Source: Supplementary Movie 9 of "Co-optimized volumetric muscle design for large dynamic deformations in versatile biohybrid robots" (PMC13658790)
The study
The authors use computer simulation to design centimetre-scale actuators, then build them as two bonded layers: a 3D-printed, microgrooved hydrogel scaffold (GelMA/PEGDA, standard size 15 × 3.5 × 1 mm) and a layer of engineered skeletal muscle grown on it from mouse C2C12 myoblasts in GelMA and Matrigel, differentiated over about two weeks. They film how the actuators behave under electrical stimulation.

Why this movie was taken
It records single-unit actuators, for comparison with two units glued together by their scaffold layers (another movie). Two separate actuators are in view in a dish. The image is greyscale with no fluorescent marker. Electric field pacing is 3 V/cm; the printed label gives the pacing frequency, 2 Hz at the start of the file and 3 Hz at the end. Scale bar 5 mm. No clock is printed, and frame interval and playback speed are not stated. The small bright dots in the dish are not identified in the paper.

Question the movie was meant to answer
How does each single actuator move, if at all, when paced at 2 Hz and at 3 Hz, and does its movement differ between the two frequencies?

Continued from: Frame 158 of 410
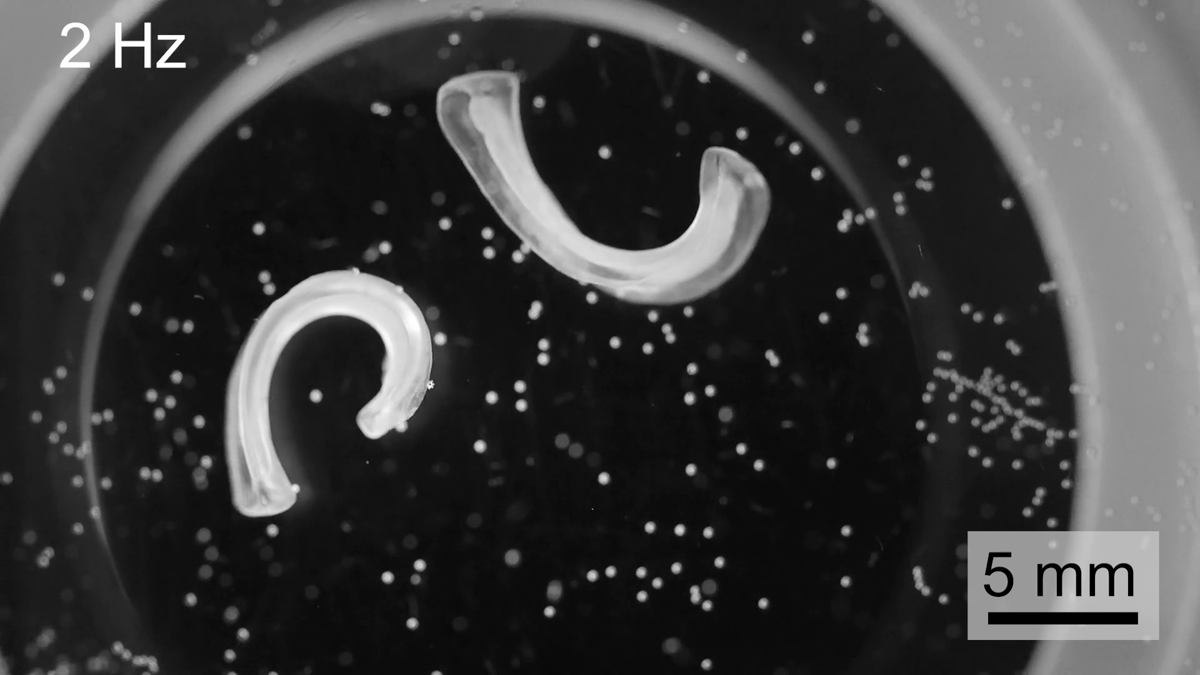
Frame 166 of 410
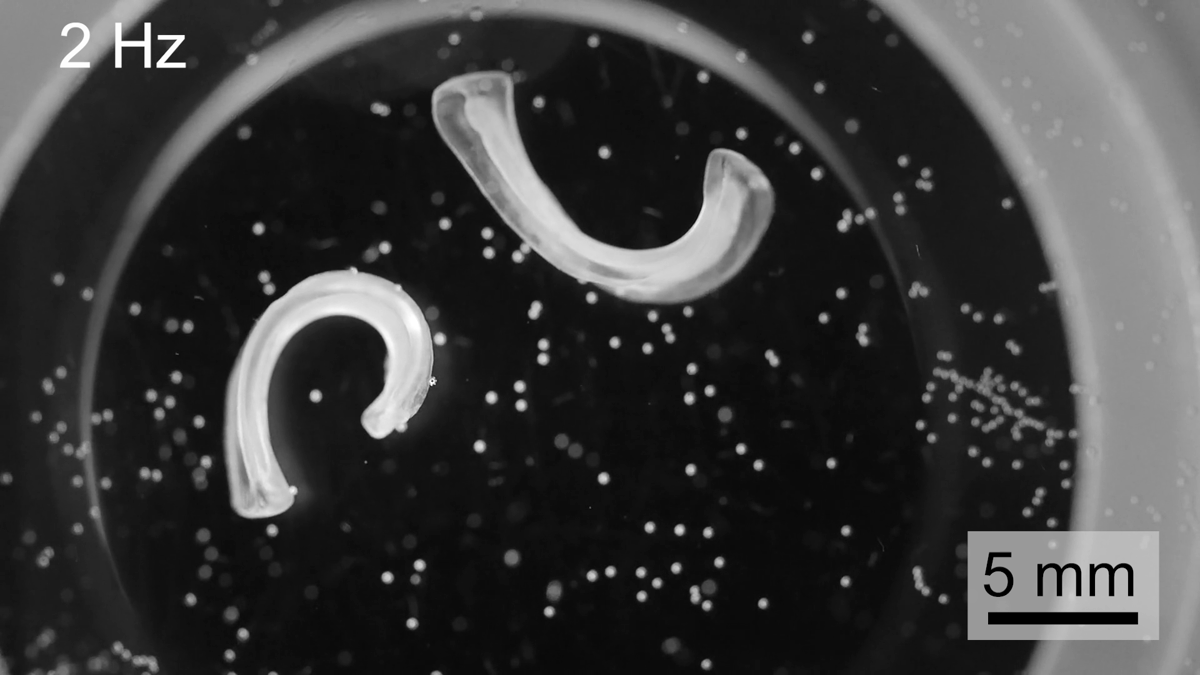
The hook's muscle gives a short twitch, and both strips recoil to rest, with the U leading. The U is near peak flexion at frames 159 to 160 and almost reopened by frame 162 to 163. The hook's tip peaks around frame 160 and its longer limb around 161; by frame 163 both are more than about half recoiled, almost in step, and they near rest at frames 165 to 166. The limb's lag has shrunk to a fraction of a frame, as in earlier short twitches.

Both bodies share an onset, so the U's earlier reversal reflects how long each muscle stays active or how each strip turns force into bending, rather than when it is triggered. A stiffer elastic return in the U, less fluid drag on its more open shape, or muscle that relaxes faster are all possible. Only the last kind of difference, one in activation, would also fit the hook's alternation.

The U's ends swing a little under 0.3 mm and the hook's tip about 0.4 mm. The arches again keep their place against the dots, with no visible net travel.

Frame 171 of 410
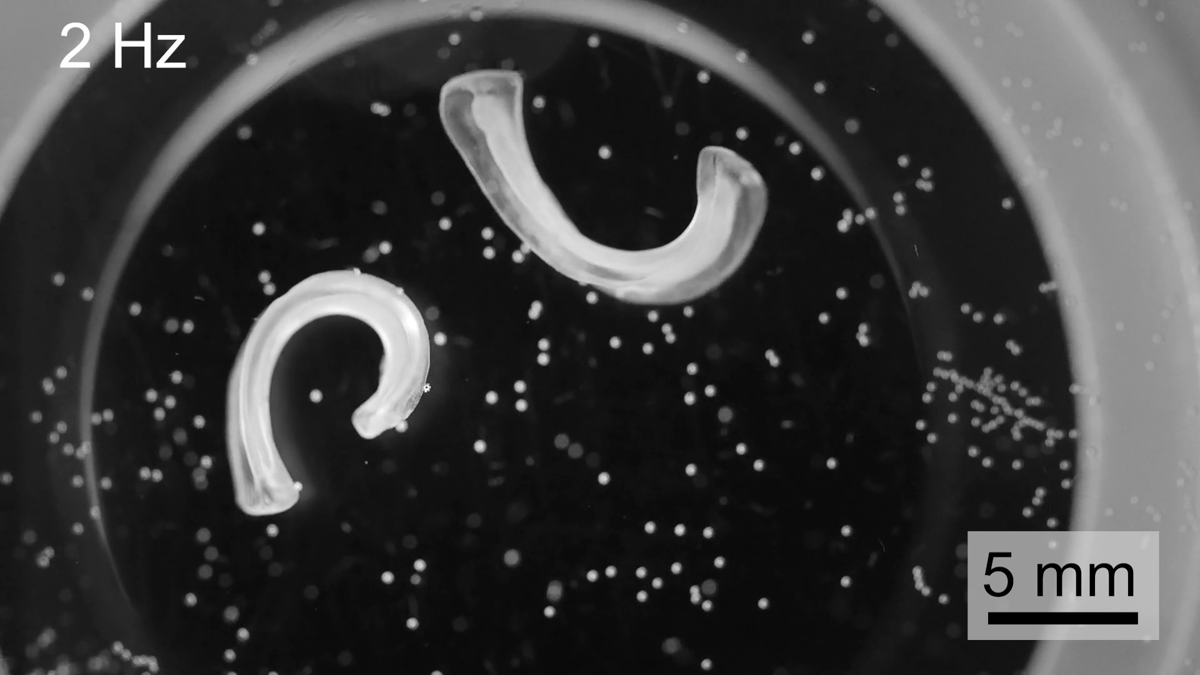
The muscle rests and then twitches again exactly on schedule. Neither strip moves perceptibly from frames 166 to 169, so the hook's slow limb had already finished recoiling. By frame 171 both bodies have flexed together: each end of the U moves inward by about a quarter of a millimetre, the hook's tip by about a third, and the limb end by less.

This onset comes 25 frames after the one at frame 146 and 50 after that at frame 121, so all three catch the same phase of the stroke. The first-step swing is similar each time. All three, however, fall on the hook's long twitches, two pulses apart, so they show that the pattern is stable, not that every contraction is equal. The U, which does not alternate, gives the cleaner test: its ends keep nearly the same swing over these four pacing periods, with neither visible fatigue nor a build-up of force.

The arches keep their place against the dots, so the 2 Hz twitch still bends each actuator without visible net travel.

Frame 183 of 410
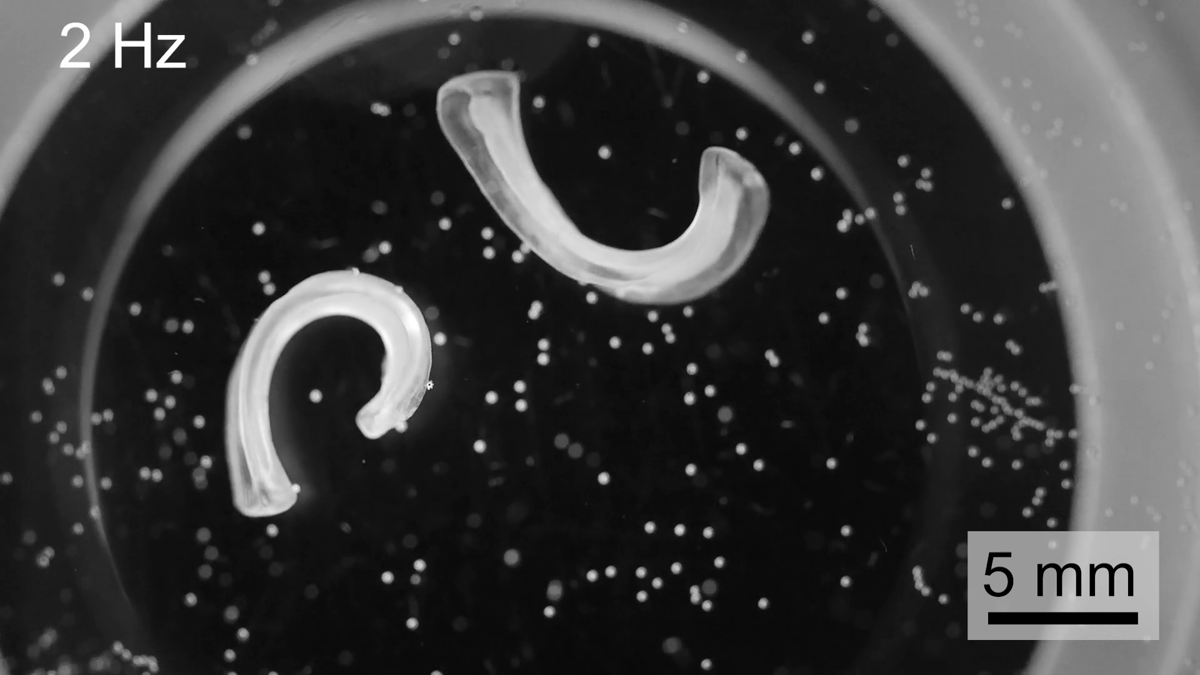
The hook's muscle finishes another long twitch, recoils and begins the next on the same schedule, so 2 Hz pacing still captures every contraction. The tip closes furthest around frame 173 and is returning at frame 175, when the U has largely reopened but the longer limb remains close to its innermost point. The tip is close to rest at frames 177 to 178 with the limb still part-way out, and both are at rest by about frame 181. At frame 183 each strip is caught early in flexion, 25 frames after the matching phase at frame 158. No pulse has been missed, but the hook keeps alternating long and short twitches.

The dots stuck to the hook ride with its ends, whereas a free dot inside its mouth does not visibly shift through the stroke. Either each small, reversing bend moves little fluid there, or that dot has settled on the dish; if so, it is a good position reference but a poor flow tracer. Against it, the hook's arch still shows no net travel.

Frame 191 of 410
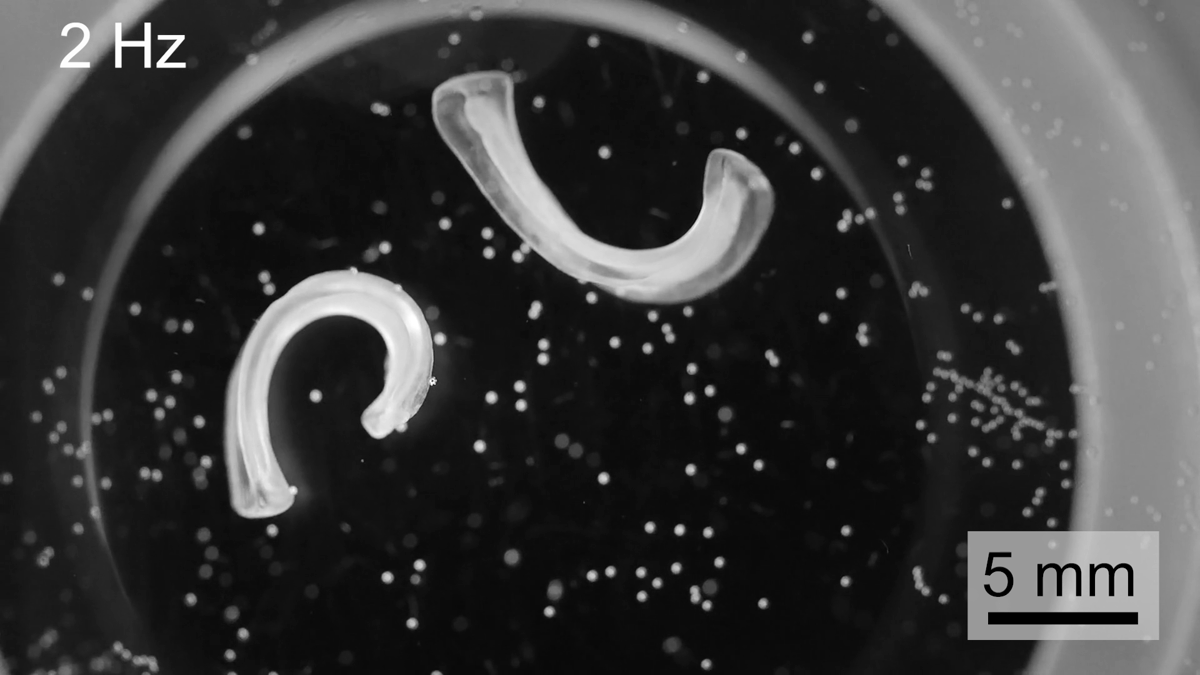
The hook's muscle gives a short twitch and relaxes, with the U again leading the recoil. The U is near peak flexion from frames 184 to 185 and mostly reopened by frame 187. The hook's tip is innermost around frames 184 to 186; by 187 both it and the longer limb have begun to return, nearly together. Both are near rest by frames 190 to 191, the tip having recoiled about 0.4 mm.

If the file plays in real time, the tip's fastest movement is several millimetres per second. At that speed and body size, fluid inertia should not be negligible, so a quick close and slower opening could in principle give some thrust. The arches nevertheless hold their place against the dots. Probably the stroke is too small and the two ends, swinging toward each other, largely cancel; contact with the dish could also resist sliding.

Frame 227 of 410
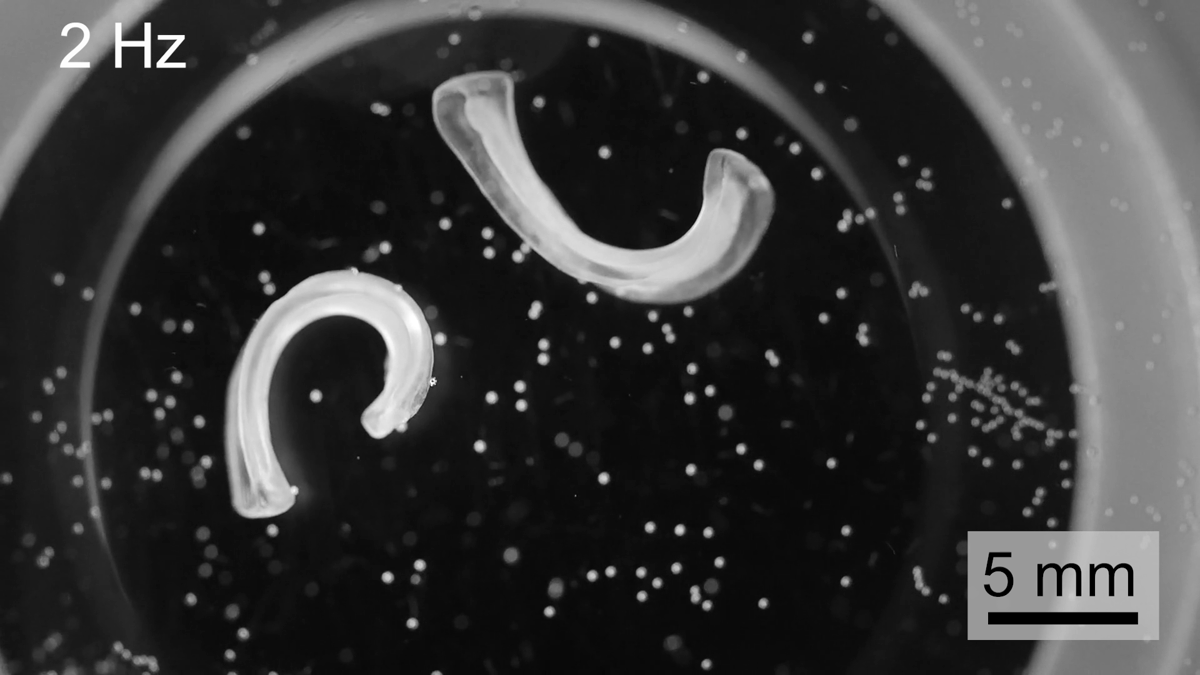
The hook's muscle keeps answering 2 Hz pacing, but its alternation fades. The twitch starting near frame 195, due to be a long one, is already shorter than its predecessors. Those starting near frames 208 and 220 are both of the short kind, with the longer limb flexed to at least half for about 4 frames instead of about 6. The limb now follows the tip closely. A cause built rigidly into alternate pulses, such as opposite polarity, would be expected to persist, so a drifting state of the muscle itself seems more likely, perhaps in its calcium stores or excitability; no signal here reports either.

The U changes little. Both strips lie near their resting curl from frames 215 to 219 and are strongly flexed together at frame 221, four pacing periods after frame 171. The U is still flexed at frame 223 and mostly open by 224 to 225. By frame 227 both strips are nearly at rest, with only about 0.04 mm left in the hook's ends.

Against the dots, both arches keep their frame 191 places, so any net displacement at 2 Hz remains too small to see.

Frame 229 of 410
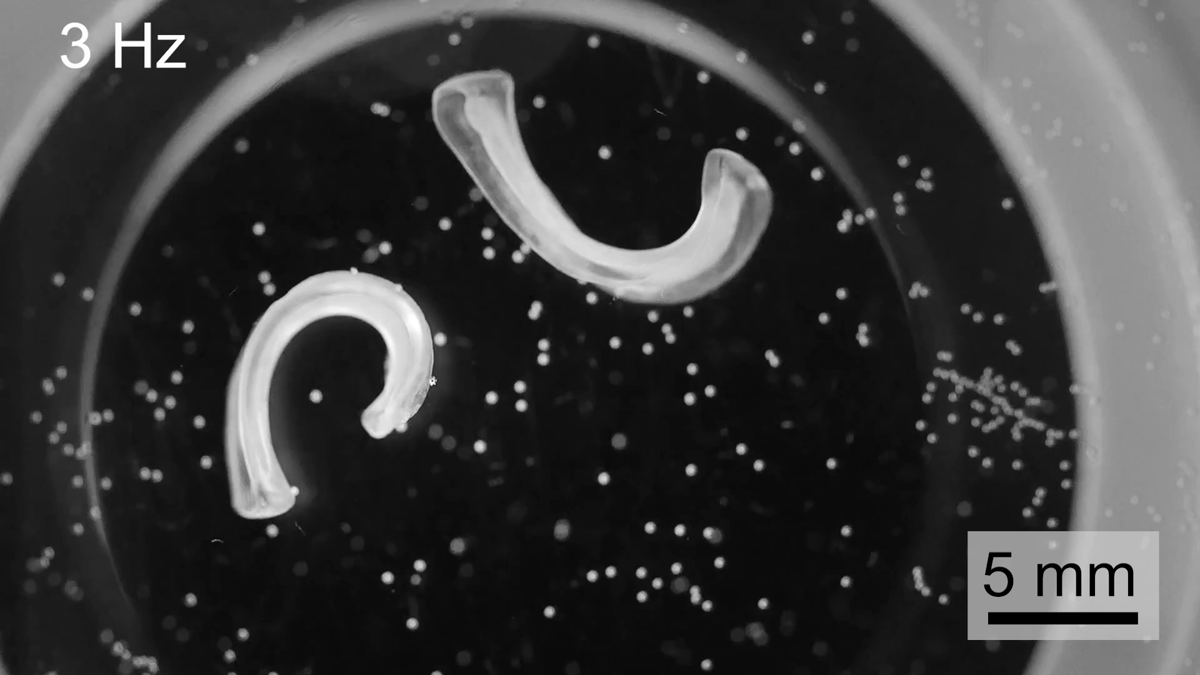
The movie cuts here to a separate recording paced at 3 Hz, so the break in twitch rhythm is not a change in the muscle. Both strips reappear with nearly the same curl and place as at frame 227. One frame cannot show whether they are resting or partway through a twitch. The shorter arm of the U sits slightly further inward than before, by about 0.06 mm, so a little extra shortening or unfinished recoil is possible there.

The cut also helps with the dots. Several blurred ones, probably suspended, have changed position, so some unrecorded time has probably passed, while most sharp ones, including the one in the hook's mouth, have not. That favours my earlier alternative that this dot has settled, making it a sound position reference. Against such dots, neither arch has visibly travelled even across the gap.

At real-time playback, 3 Hz would mean about 8.3 frames per pulse. The hook's slow limb needed roughly that long to recoil in its long twitches, so it should lose its rest phase first.

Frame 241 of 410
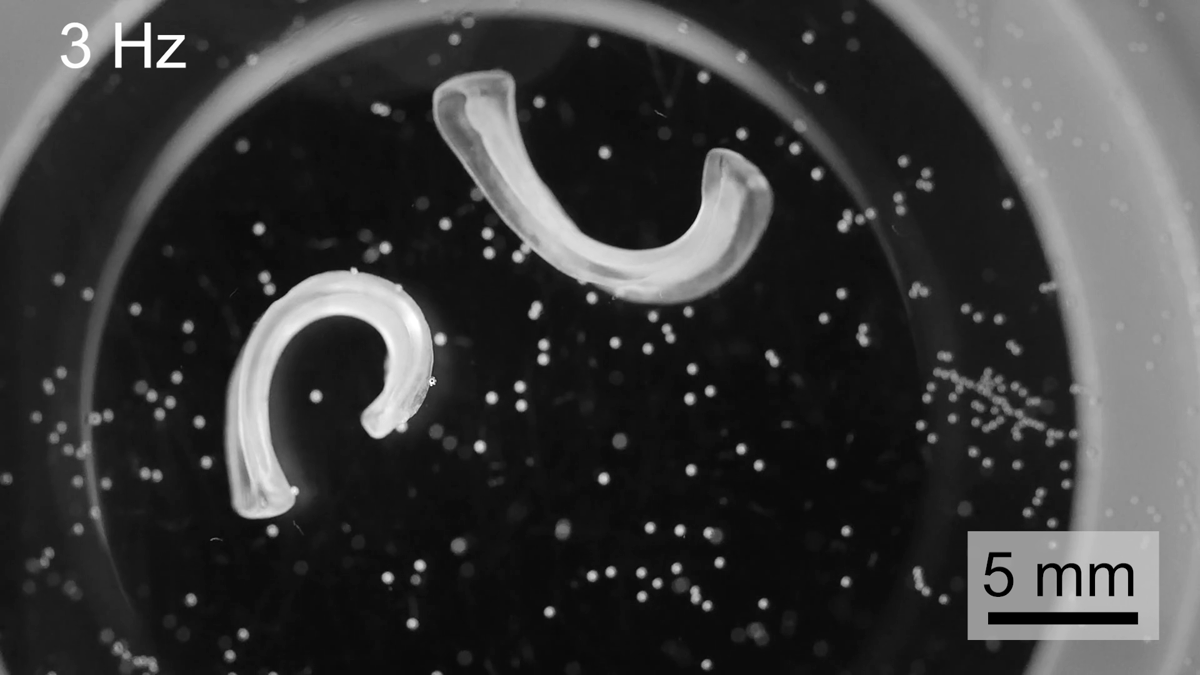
The muscle also twitches at 3 Hz and reopens between pulses, so twitches do not fuse. In C2C12 myotubes, low frequencies leave time to repolarise and higher ones give more tetanic-like contractions (PMC13394671). The hook starts to close at frame 232 and is flexed at 233; the U follows about one frame later and is flexed at 234 to 236. Both are nearly open at 237 and settled by 239. At 2 Hz they started together, so the hook's lead is new, and unexplained.

The strokes are smaller in the hook: its tip swings about 0.36 mm, against 0.42 to 0.46 mm at 2 Hz, and its limb about 0.2 mm, against about 0.3 mm. The U's longer arm keeps nearly its 2 Hz swing. Part of the difference lies in the resting posture: the hook's ends and the U's shorter arm settle some 0.04 to 0.07 mm further inward than during 2 Hz pacing. Residual tension could do this, as could slow resettling between recordings.

My prediction that the hook's slow limb would lose its rest phase is not supported. Neither arch has visibly travelled against the dots.

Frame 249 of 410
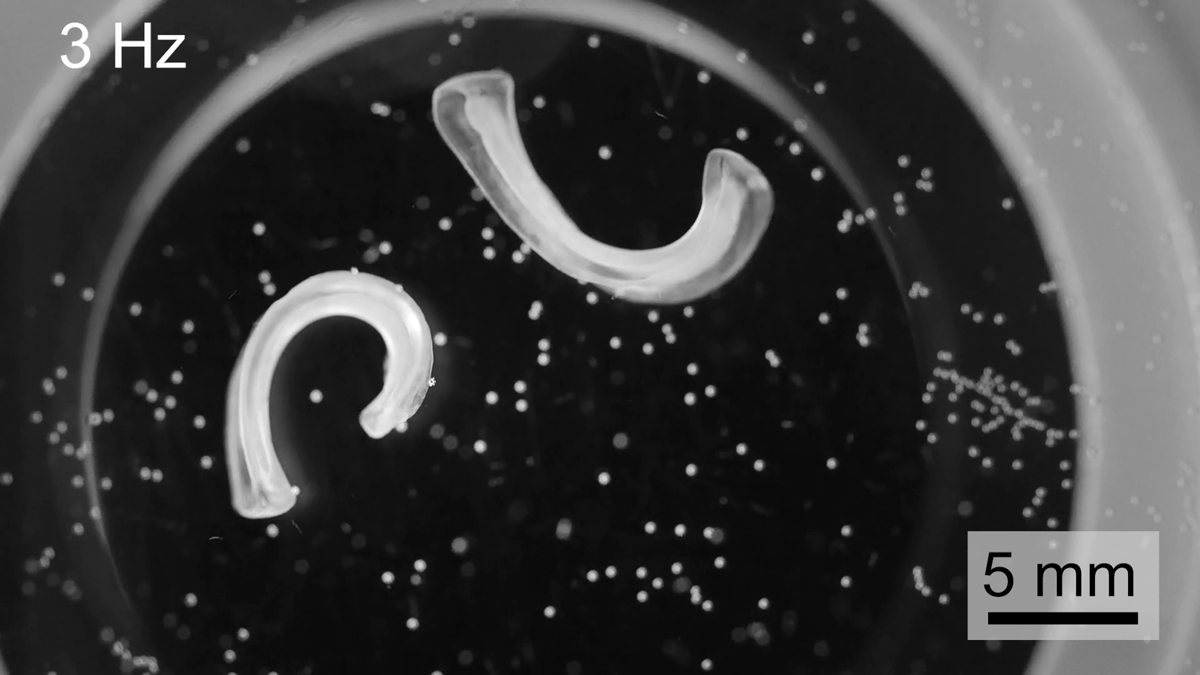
The U's muscle twitches again, but the hook's muscle does not answer, so the two actuators now respond differently to the same 3 Hz field. Each end of the U swings inward by 0.2 to 0.3 mm between frames 241 and 243, is opening by 245 and is back at its resting curl by 246 to 247. The hook holds its resting curl throughout, its tip moving by less than about 0.02 mm. Every pulse at 2 Hz made the hook flex, so its myotubes probably need longer than a third of a second to recover excitation or calcium release; a field close to their threshold is an alternative.

The U's onset comes about 8 frames after its previous one, as real-time playback predicts. Its recoil takes about as long as at 2 Hz, so faster pacing mainly shortens its rest, to about three frames. Calcium re-uptake and gel springback still seem nearly to finish between pulses, preventing summation.

At frame 249 the hook's tip is just beginning to flex again while the U is still at rest: the hook leads once more. Neither arch has travelled visibly against the dots.

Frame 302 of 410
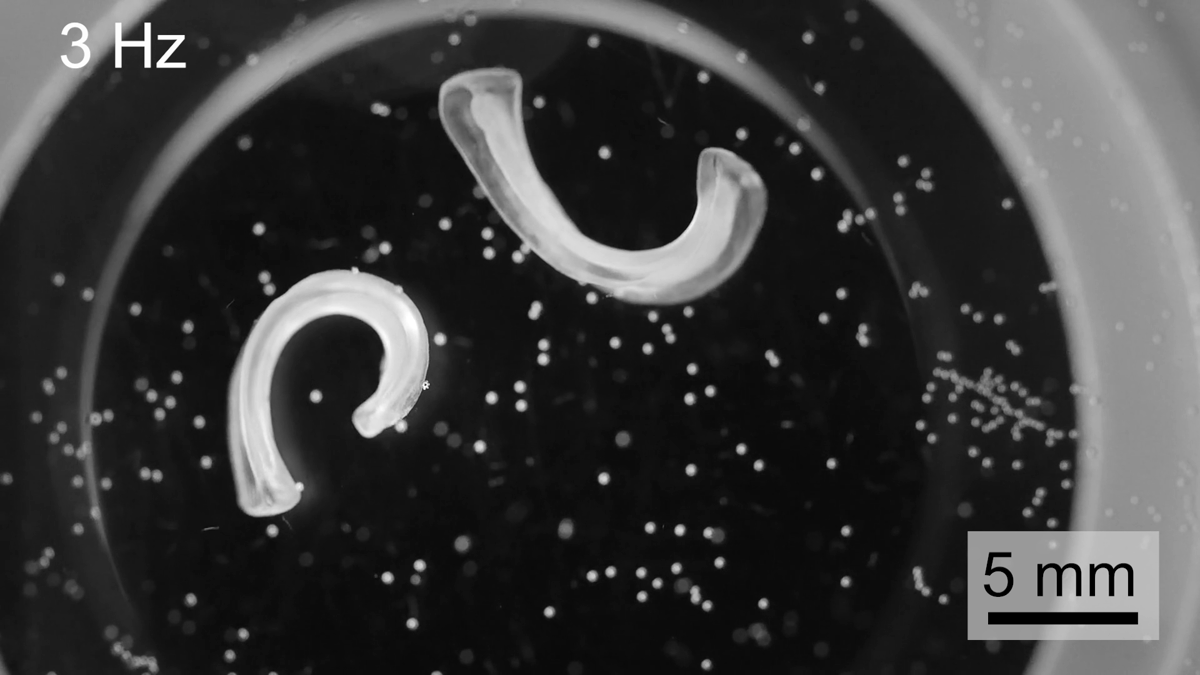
The hook's muscle answers every second 3 Hz pulse, while the U's muscle answers all of them. From frame 249 the U flexes about every 8.3 frames. The hook flexes with the U near frames 250, 267, 284 and 301, and stays at its resting curl through the U's twitches near frames 259, 276 and 293. Its contraction rate is therefore about 1.5 Hz, slower than under 2 Hz pacing. Near frame 293 the U's ends are flexed by about a quarter of a millimetre while the hook does not move visibly at all.

When the hook does respond, its tip swings about 0.35 mm each time, so its contractile machinery is not obviously exhausted. Misses are all-or-none across the strip, which suggests a failure of excitation or calcium release rather than of the sarcomeres. Alternating long and short twitches at 2 Hz could be a milder form of the same incomplete recovery. A field near threshold is the other possibility. In each response the hook still starts up to a frame before the U.

At rest, both arches keep their places against the settled dots, so these twitches produce no visible net travel.

